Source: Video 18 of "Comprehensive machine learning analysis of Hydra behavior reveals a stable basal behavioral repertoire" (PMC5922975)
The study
The authors film Hydra polyps, extract motion and shape features from 5 s video windows, and use supervised classifiers and unsupervised embedding (t-SNE) to sort the windows into behavior types.

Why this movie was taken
It shows example clips that the unsupervised method placed in one region of the embedding map. The map came from one Hydra vulgaris polyp (AEP strain) filmed for 3 days and nights in a 12 h light/12 h dark cycle, between glass coverslips 100 µm apart, so movement is nearly two-dimensional. The movie is a montage of 42 clips (7 columns, 6 rows), apparently the same animal at different times, played together. The polyp, with a body column and tentacles, is bright on a dark background; no fluorescent marker is mentioned. The paper does not explain the black areas or the brightness differences between panels. The printed clock runs from 0.0 to 4.8 s, 0.2 s per frame. No scale bar.

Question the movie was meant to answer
What do the body column and tentacles do in these clips, and is it the same in all of them?

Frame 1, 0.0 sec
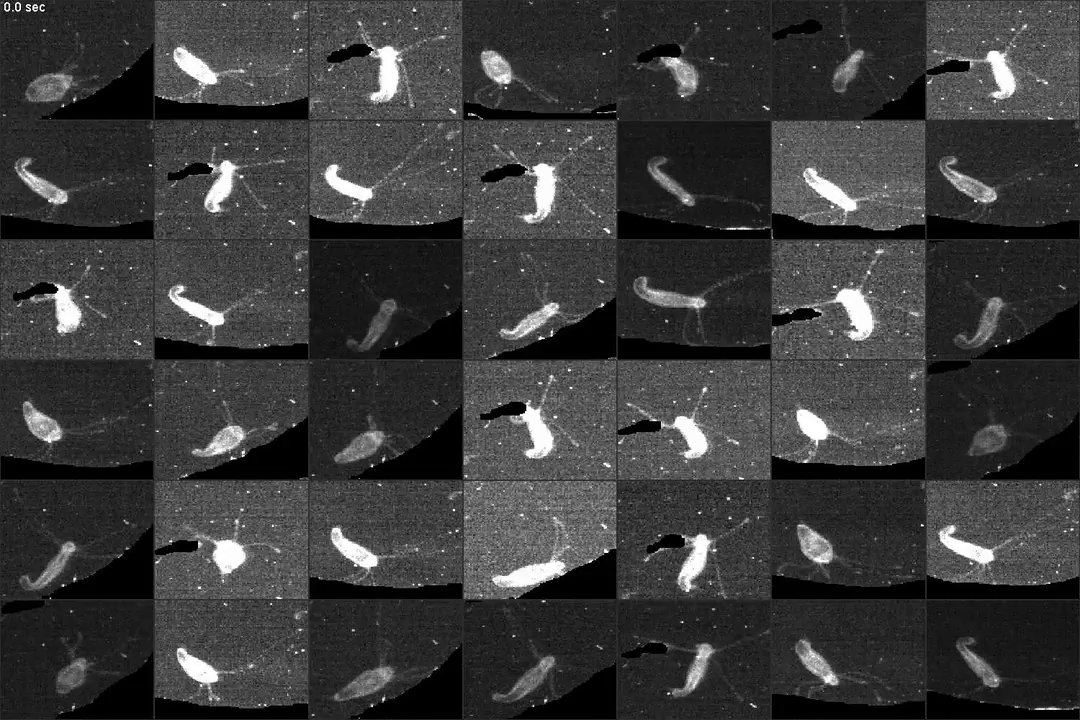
Each panel shows a Hydra polyp: a hollow tube with a mouth and tentacle ring at one end and an adhesive foot at the other. In Hydra, two layers of epitheliomuscular cells move this tube against its fluid-filled gut. Longitudinal fibres in the ectoderm shorten the column, circular fibres in the endoderm narrow and lengthen it, and separate circuits of the nerve net drive different movements. The tentacles have the same two layers and can act partly independently of the column.

The clips share one region of a behavior map, so the test is whether the column and tentacles do the same thing in all of them over 5 s. At the start, the polyp is not in a single posture. Many columns are moderately elongated and bent, often hooked at the end opposite the tentacles, presumably the foot. Others are short and ovoid, and one is nearly round, so longitudinal muscle is probably more shortened there, or the column has not re-extended after an earlier contraction. Many tentacles reach outward as long, thin threads even from some short bodies, so column length and tentacle extension are not locked together. One frame cannot show which muscles are active, and the unexplained panel brightness should not be read as physiology.

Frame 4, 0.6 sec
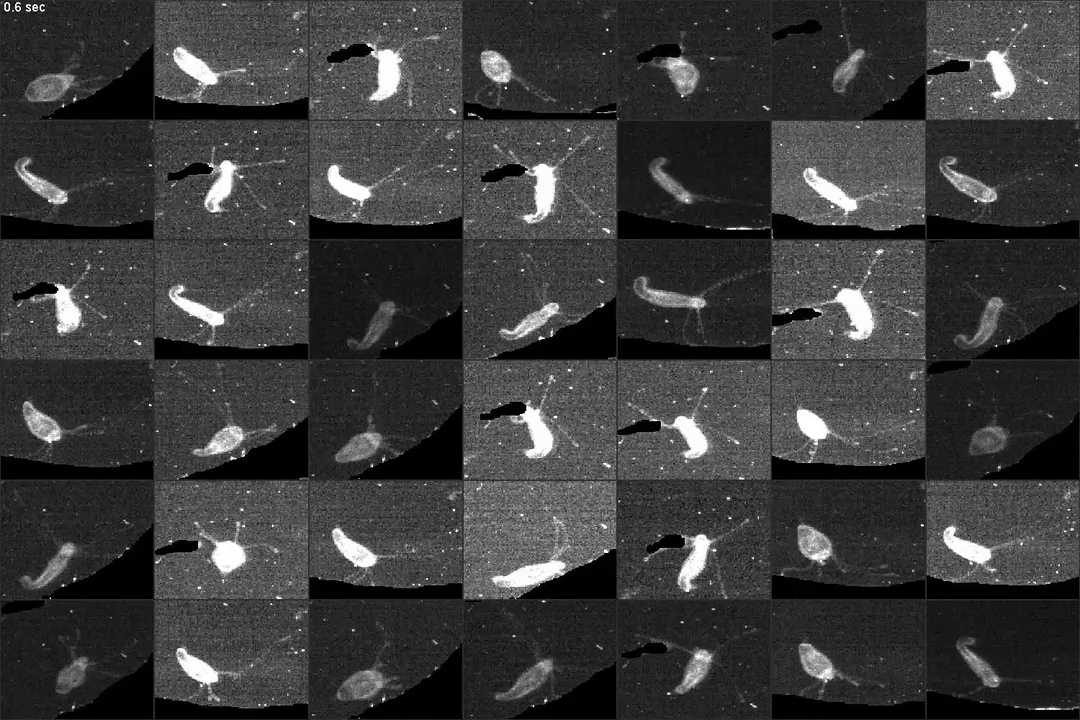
In about a third of the clips, the polyp is now shortening its column, while in most it holds its posture. The clearest cases are two bent columns beside black patches in the top row (third and fifth clips), which start to round up, and three elongated columns in the bottom row (third, fifth and sixth clips), which become shorter and broader. The hooked column at the right end of the fifth row also shortens by roughly a tenth, mostly in the first 0.2 s.

Shortening with widening is what longitudinal ectodermal fibres should produce as they pull the ends together around a nearly constant gut volume. Most of the change in each clip takes only 0.2–0.4 s, which suggests nerve-triggered excitation spreading quickly through the epithelium. In other Hydra work, contraction-burst neurons activate the ectodermal muscle in such contractions [PMC7452734]; they cannot be seen here.

Most extended tentacles stay out, even beside shortening columns. The exception is the third clip of the bottom row, where several tentacles draw in and thicken by about 0.4 s, together with the column. Contraction is therefore not yet common to all the clips, and tentacle muscle joins in only some: the group may mix late starters with polyps at different stages of contraction.

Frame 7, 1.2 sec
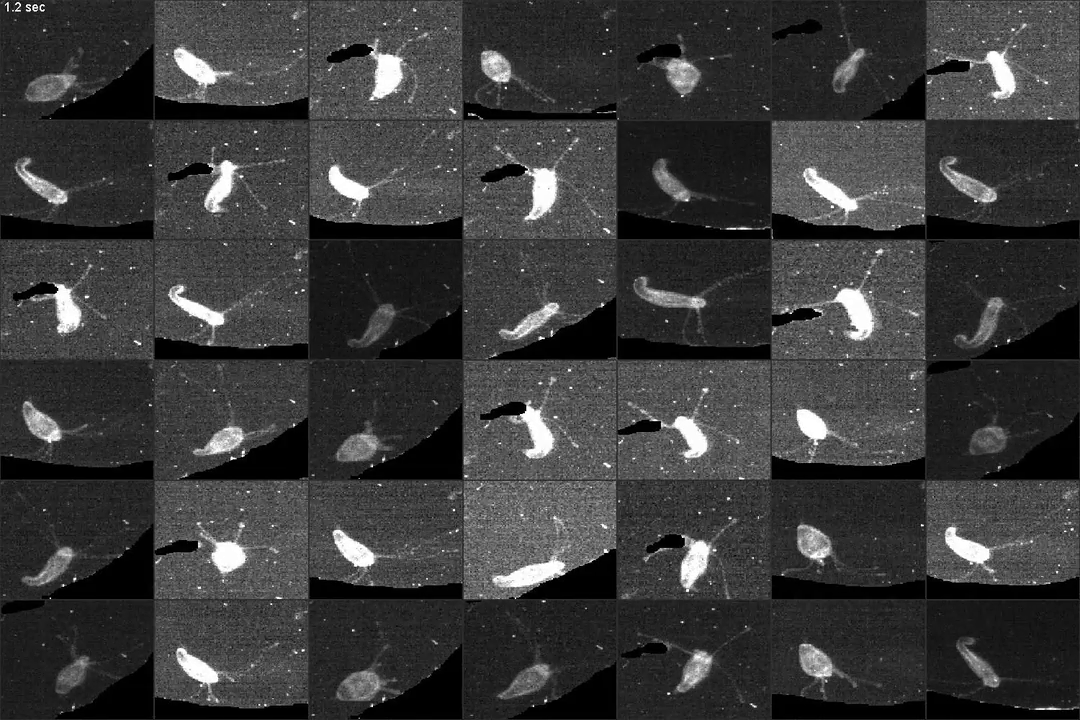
More polyps are now shortening their columns, but at different times from clip to clip, so contraction looks like the shared event with a staggered start. The bent polyps beside black patches in the top row (third and fifth clips) go on rounding up. Shortening begins in the fourth clip of the second row and the fifth of the fifth row, and it becomes plain in a slender column in the second row (fifth clip), one in the third row (third clip) and one at the left end of the fifth row. Several already ovoid polyps become rounder still. Others, such as the long hooked columns at both ends of the second row, barely change.

In several of these shortening columns, the middle swells while the presumed foot end stays narrow. Longitudinal fibres probably shorten the main column more than the stalk, and the displaced gut fluid widens the middle, although a difference in wall stiffness could look the same.

Most visible tentacles remain extended, but not all. In the third clip of the fourth row, long tentacles draw in to stubs by 1.2 s as the column, already short at the start, rounds up further. In the second clip of the sixth row, a long tentacle shortens before the column has visibly changed. Tentacle muscle can therefore act with the column or on its own, as expected if it is excited partly independently.

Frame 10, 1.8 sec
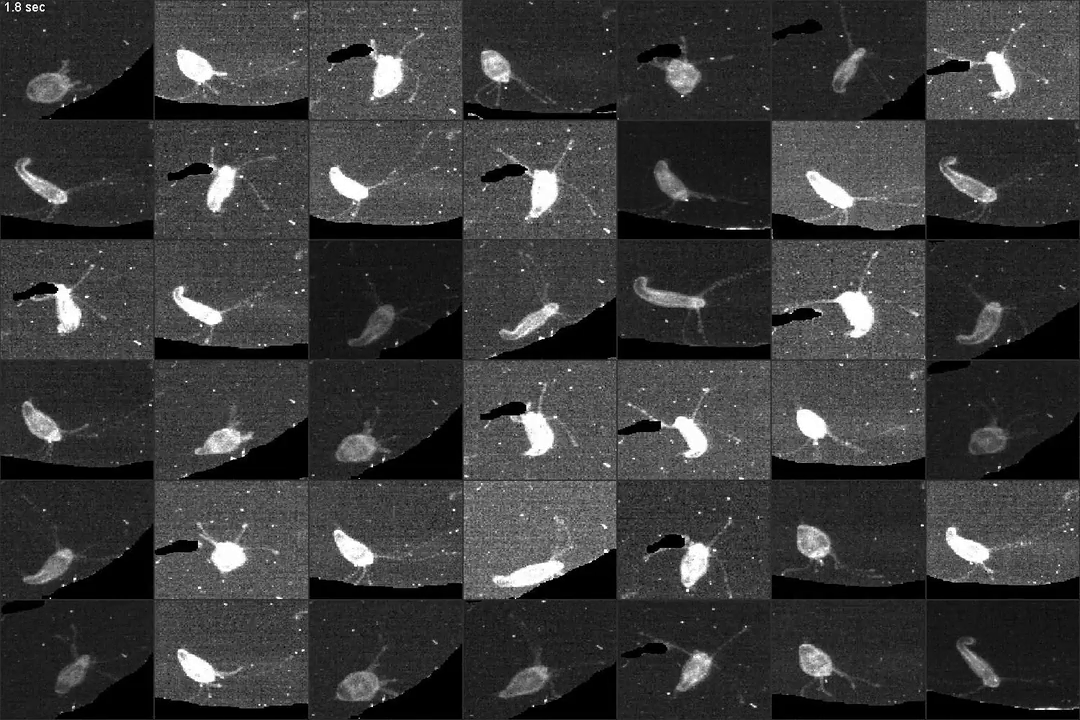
The polyp now shortens its tentacles together with its column in several more clips. In the first clip of the top row, an oval column rounds up while the tentacles draw in to shorter, thicker stubs; in the second, the column becomes oval and one tentacle thickens, but other long threads stay out. In the fourth row (second clip), tentacles retract over about 0.6 s. The tentacles' own longitudinal fibres are probably contracting, possibly recruited by excitation reaching the head, although separate tentacle activity could look the same. The coupling is loose: in the fourth clip of the second row and the fifth of the fifth, columns have shortened clearly while tentacles stay long.

Column shortening also starts or advances in the second and sixth clips of the second row and the last two of the third. In the two second-row polyps, the bent or hooked foot end straightens as the body thickens, so the stalk either joins in or is straightened by the swelling column. The long hooked column in the third row (fifth clip) still barely changes.

The first clip of the sixth row does the opposite: its ovoid column has been growing slowly longer and narrower since the start, as if relaxing or being extended by its endodermal circular fibres.

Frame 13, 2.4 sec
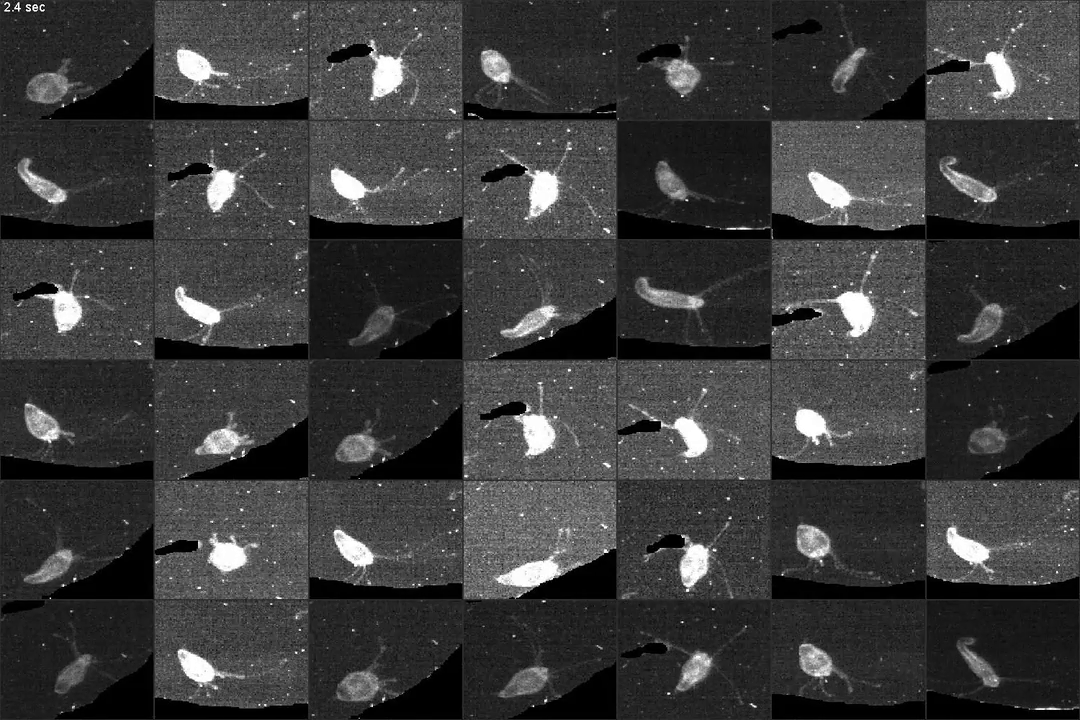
The polyp is now contracting more tentacles, and the clearest retractions come from columns that were already short. In the fifth row (second clip), a nearly round polyp pulls its tentacles down to short stubs while the column flattens further along its axis and becomes broader than long. In the fourth row (first and sixth clips), tentacles draw in as the columns broaden. In these clips tentacles and column move within about 0.2–0.4 s of each other, so what comes first is an already shortened column, not a delay within one contraction. Excitation strong enough to shorten the column further may also reach the tentacles, or both may be late parts of a longer contraction.

Other columns are shortening with tentacles mostly still out. The bent polyp at the left of the third row becomes a broad oval within about 0.4 s while its tentacles begin to shorten. Columns also shorten in the second row (second and third clips, the third with its long tentacles partly drawn in), the fourth row (fourth) and the fifth (fourth).

The hooked polyps ending the second and sixth rows barely change, so contraction is still not shared by every clip.

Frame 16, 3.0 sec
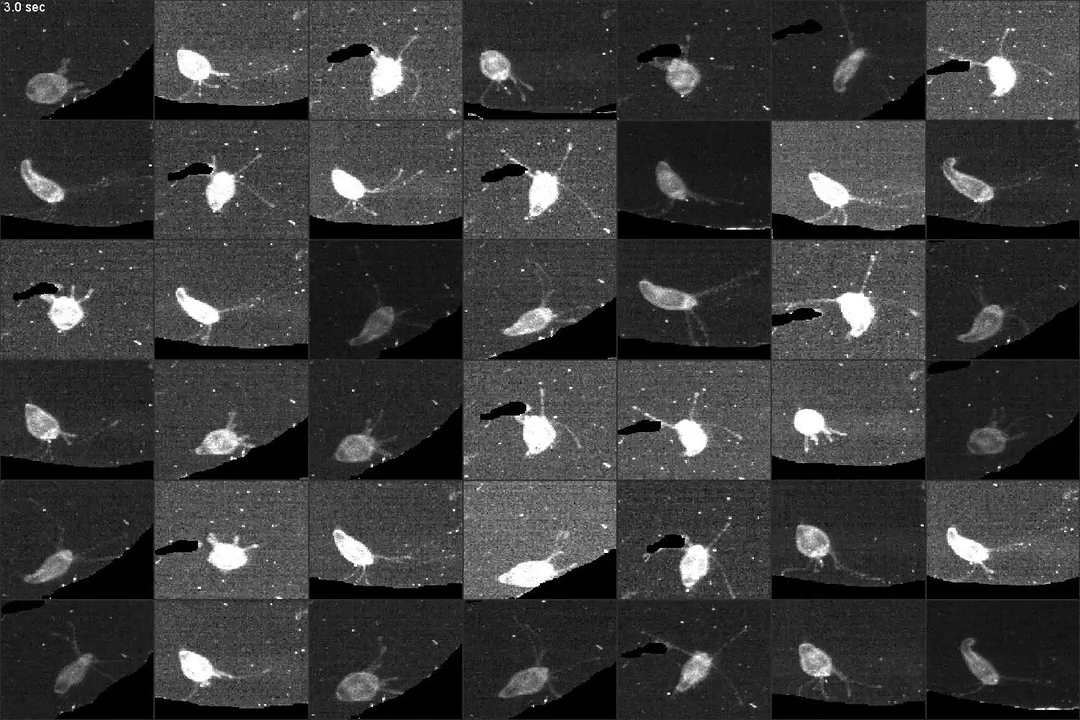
The polyp now contracts in the hooked clips that had been holding still, which weakens the idea that they belong to a different behavior: they were starting late. The hooked columns at both ends of the second row and the one ending the sixth shorten and thicken, mostly within about 0.4 s. The long one in the third row (fifth clip) starts just as fast but goes on shortening more slowly. Their hooks partly open. Ectodermal longitudinal fibres along the column would do this, with the stalk either active or passively straightened. In the third-row polyp the long tentacles stay out, as they do in the fifth clip of the fourth row, where a bent column rounds up over the same interval.

At the left of the third row, the broad oval polyp becomes nearly round and pulls its tentacles down to stubs within about 0.4 s. Its shortening had only briefly slowed, so this could be a second pulse or the second half of one contraction. Two top-row polyps (fourth and seventh clips) also shorten, the fourth drawing in its tentacles. In the fourth row, the sixth polyp's tentacles retract further around an almost spherical column.

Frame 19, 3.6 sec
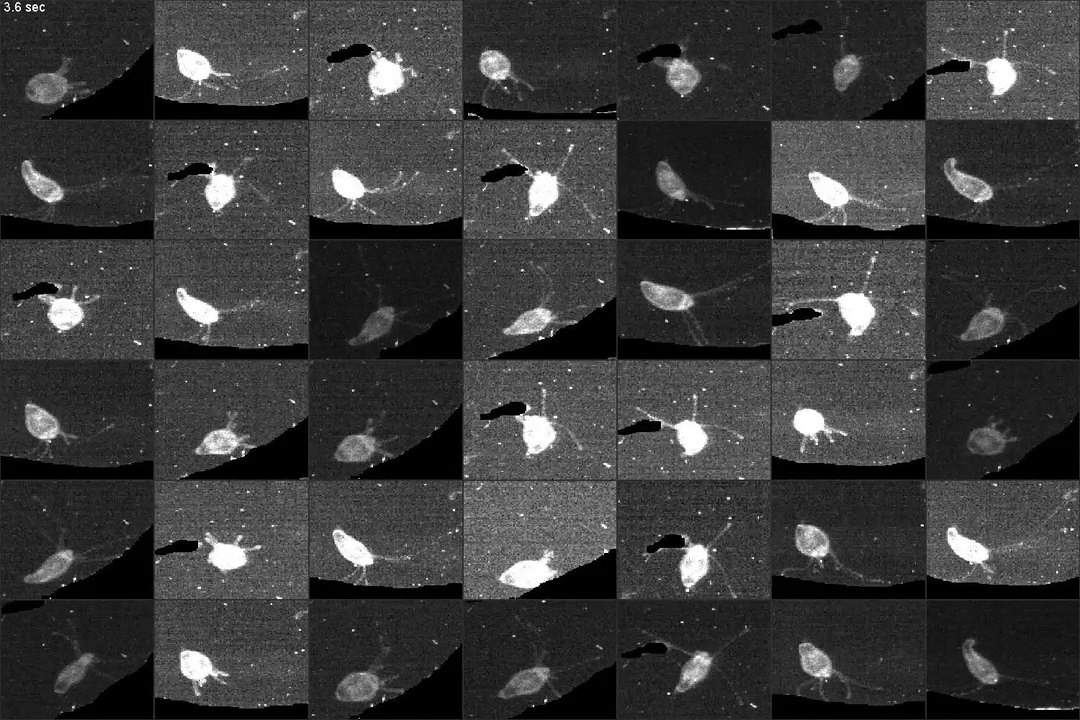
The polyp now carries the contraction into its tentacles in three more clips, each from a column that had already shortened. In the top row (third clip), the fifth (fourth) and the sixth (second), long tentacles become short, thick stubs within about 0.4 s while the columns round up further. Each of these columns had shortened once and then slowed, about 2.8, 1 and 1.6 s earlier. Column and tentacles shorten almost together now, so the tentacles' longitudinal fibres do not simply respond more slowly. A later, stronger pulse that also excites the tentacles fits better, though the nerve activity cannot be seen. A similar stepwise shortening with one or more rapid peaks has been measured in freely contracting Hydra [PMC10396340].

Other polyps are still at the column stage. In the top row, the sixth becomes a compact oval and the seventh rounds up. The hooked polyp in the third row (fifth clip) goes on shortening and thickening with its tentacles still out.

Many of the rest hold their shape. The first clip of the sixth row is still lengthening and narrowing, and two columns in the fifth row (first and third clips) begin to narrow slightly, probably as their muscle relaxes. The clips seem to sample different stages of one contraction sequence.

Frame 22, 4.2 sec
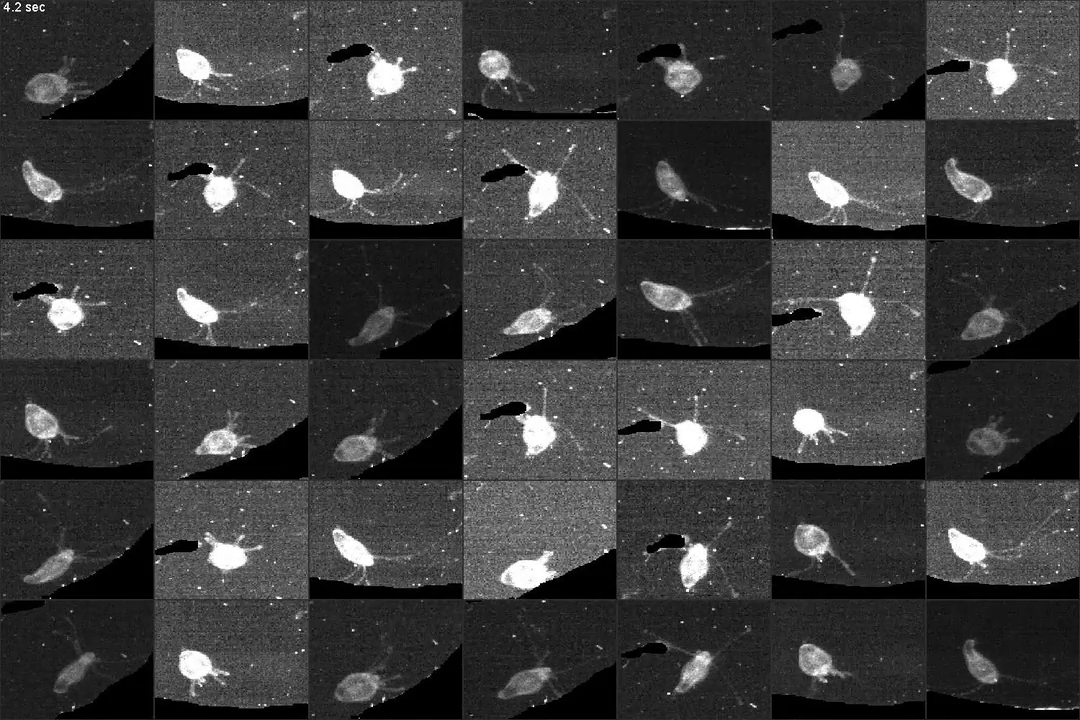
The polyp extends the contraction into its tentacles in two more clips, again from already shortened columns. In the sixth clips of the fifth and sixth rows, long trailing tentacles shorten and thicken over about 0.4–0.6 s while the columns round up further. Both columns had shortened in the first half second and then held; the sixth-row one had even narrowed again a little before this second bout, about 3.4 s after its first. Separate bouts with partial relaxation between them fit repeated contraction pulses, and the tentacles join only in the later one. Fast shortening of tentacle and column together fits a shared excitation, although its neurons cannot be seen.

Other polyps repeat or deepen the column contraction with tentacles still out. The last clip of the fifth row shortens again at about 3.8 s, the oval polyp in the top row (sixth clip) becomes nearly round, and the hooked polyp ending the sixth row opens its hook further.

Most others hold their shape, but several columns now slowly re-lengthen: the first and third clips of the fifth row and the third of the sixth become slimmer, and the first of the sixth row keeps elongating. Relaxation is therefore visible but slow relative to the contraction steps. The hooked columns at both ends of the second row have shortened but remain among the longest, so contraction is shared in direction by most clips, not in extent.

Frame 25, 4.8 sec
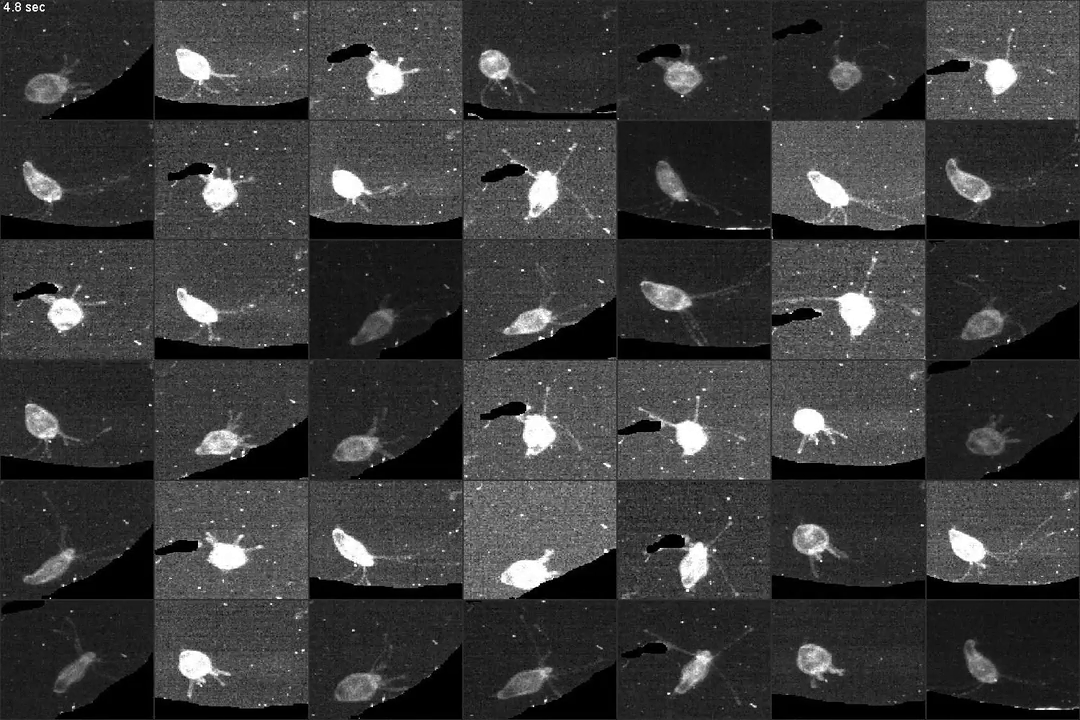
The polyp brings its tentacles into the contraction in two more clips and deepens it in a few others, while most clips hold still or slowly relax. In the second row (second clip), an already rounded column draws long, thin tentacles down to short stubs over about 0.4 s, with little further change in the column. In the third row (third clip), a column that had shortened early and then held starts a second contraction at the very end, and its long tentacle shortens and thickens within 0.2 s. In the second row (third clip), the column rounds up slightly and its tentacles shorten. In the sixth clips of the fifth and sixth rows, the columns become nearly round and the fifth-row tentacles retract further. Tentacle fibres therefore often join late, with the column or after it has rounded.

Across the 4.8 s, the shared behavior is column shortening: all but one polyp end shorter for their width than they began. It is not identical. Start times differ, some polyps end as near-spheres with stubby tentacles, and others, such as the hooked columns at both ends of the second row, end shortened but still elongated, with tentacles out. About ten columns lengthen again slightly after contracting, and the first clip of the sixth row only elongates. The clips probably capture different stages or strengths of contraction bursts, though only neural recordings could confirm this.

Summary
A Hydra polyp is a fluid-filled tube whose ectodermal longitudinal fibres shorten it; because gut volume changes little, the column widens as it shortens. At 0.0 s the columns ranged from long and hooked to ovoid, mostly with tentacles extended. By 0.6 s about a third were shortening, with the middle swelling, and in one bottom-row clip the tentacles had already drawn in. From 1.2–2.4 s tentacles retracted in several more clips, usually beside an already short column, and some hooked foot ends straightened. From 2.4–3.0 s the late hooked polyps began to contract. From 3.4 s several columns that had shortened once contracted again, often drawing their tentacles into thick stubs within about 0.4–0.6 s. By 4.8 s several polyps were near-spheres. Shortening came in quick steps, and in about eleven clips two or more bouts were separated by roughly 1–4 s. Such stepwise shortening is known from other Hydra work [PMC10396340]; neural activity is not visible here. About ten columns slowly re-lengthened by roughly 5–12% after contracting, and the first clip of the sixth row elongated throughout.

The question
The movie answers this mostly. The shared behavior is column contraction: in 41 of 42 clips the column is shorter along its axis relative to its width at 4.8 s than at 0.0 s, typically by about a fifth in length with about 30% more width, including the hooked ones at both ends of the second row. The exception is the first clip of the sixth row, which becomes about 15% longer and 20% narrower. Start time and extent differ, and tentacles retract in some (fifth row, second clip, by 2.4 s; third row, first clip, by 3.0 s; second row, second clip, by 4.8 s) but stay out in others (third row, sixth clip; fourth row, fifth). Clips this short cannot show whether they are stages of one burst or contractions of different strength.

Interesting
1. Tentacles retract mainly from columns that are already short, and in seven of the roughly eleven clips with repeated bouts they join in a later one; long hooked columns mostly keep them out. Repeated pulses may recruit tentacle muscle only once excitation is strong enough. In other work, muscle calcium rises across the whole body during contraction bursts and in the tentacle region alone during tentacle pulses [PMC8324302], so the tentacles could also be driven separately. The order is clear, the mechanism uncertain. Calcium imaging of epitheliomuscular cells in column and tentacles through whole bursts would test it.

2. The hooked foot end often straightens with the swelling of the main column or later, by up to about 1 s. Late recruitment of the stalk would be surprising, because in other Hydra work the foot circuit fires first at burst onset [PMC8144215]. The swelling column may passively straighten the stalk. I am moderately sure of the order and unsure of the cause. Regional muscle calcium imaging would separate active shortening from passive straightening.

3. Between bouts, columns hold their shape or lengthen only slowly, over 1–2.5 s, whereas most of each shortening takes 0.2–0.6 s. Slow muscle relaxation or continued low-level activity could hold them short. I am fairly sure of this asymmetry, though each lengthening is small. Longer recordings of column length with muscle calcium would test whether activity persists during pauses, and whether endodermal circular muscle drives re-extension.

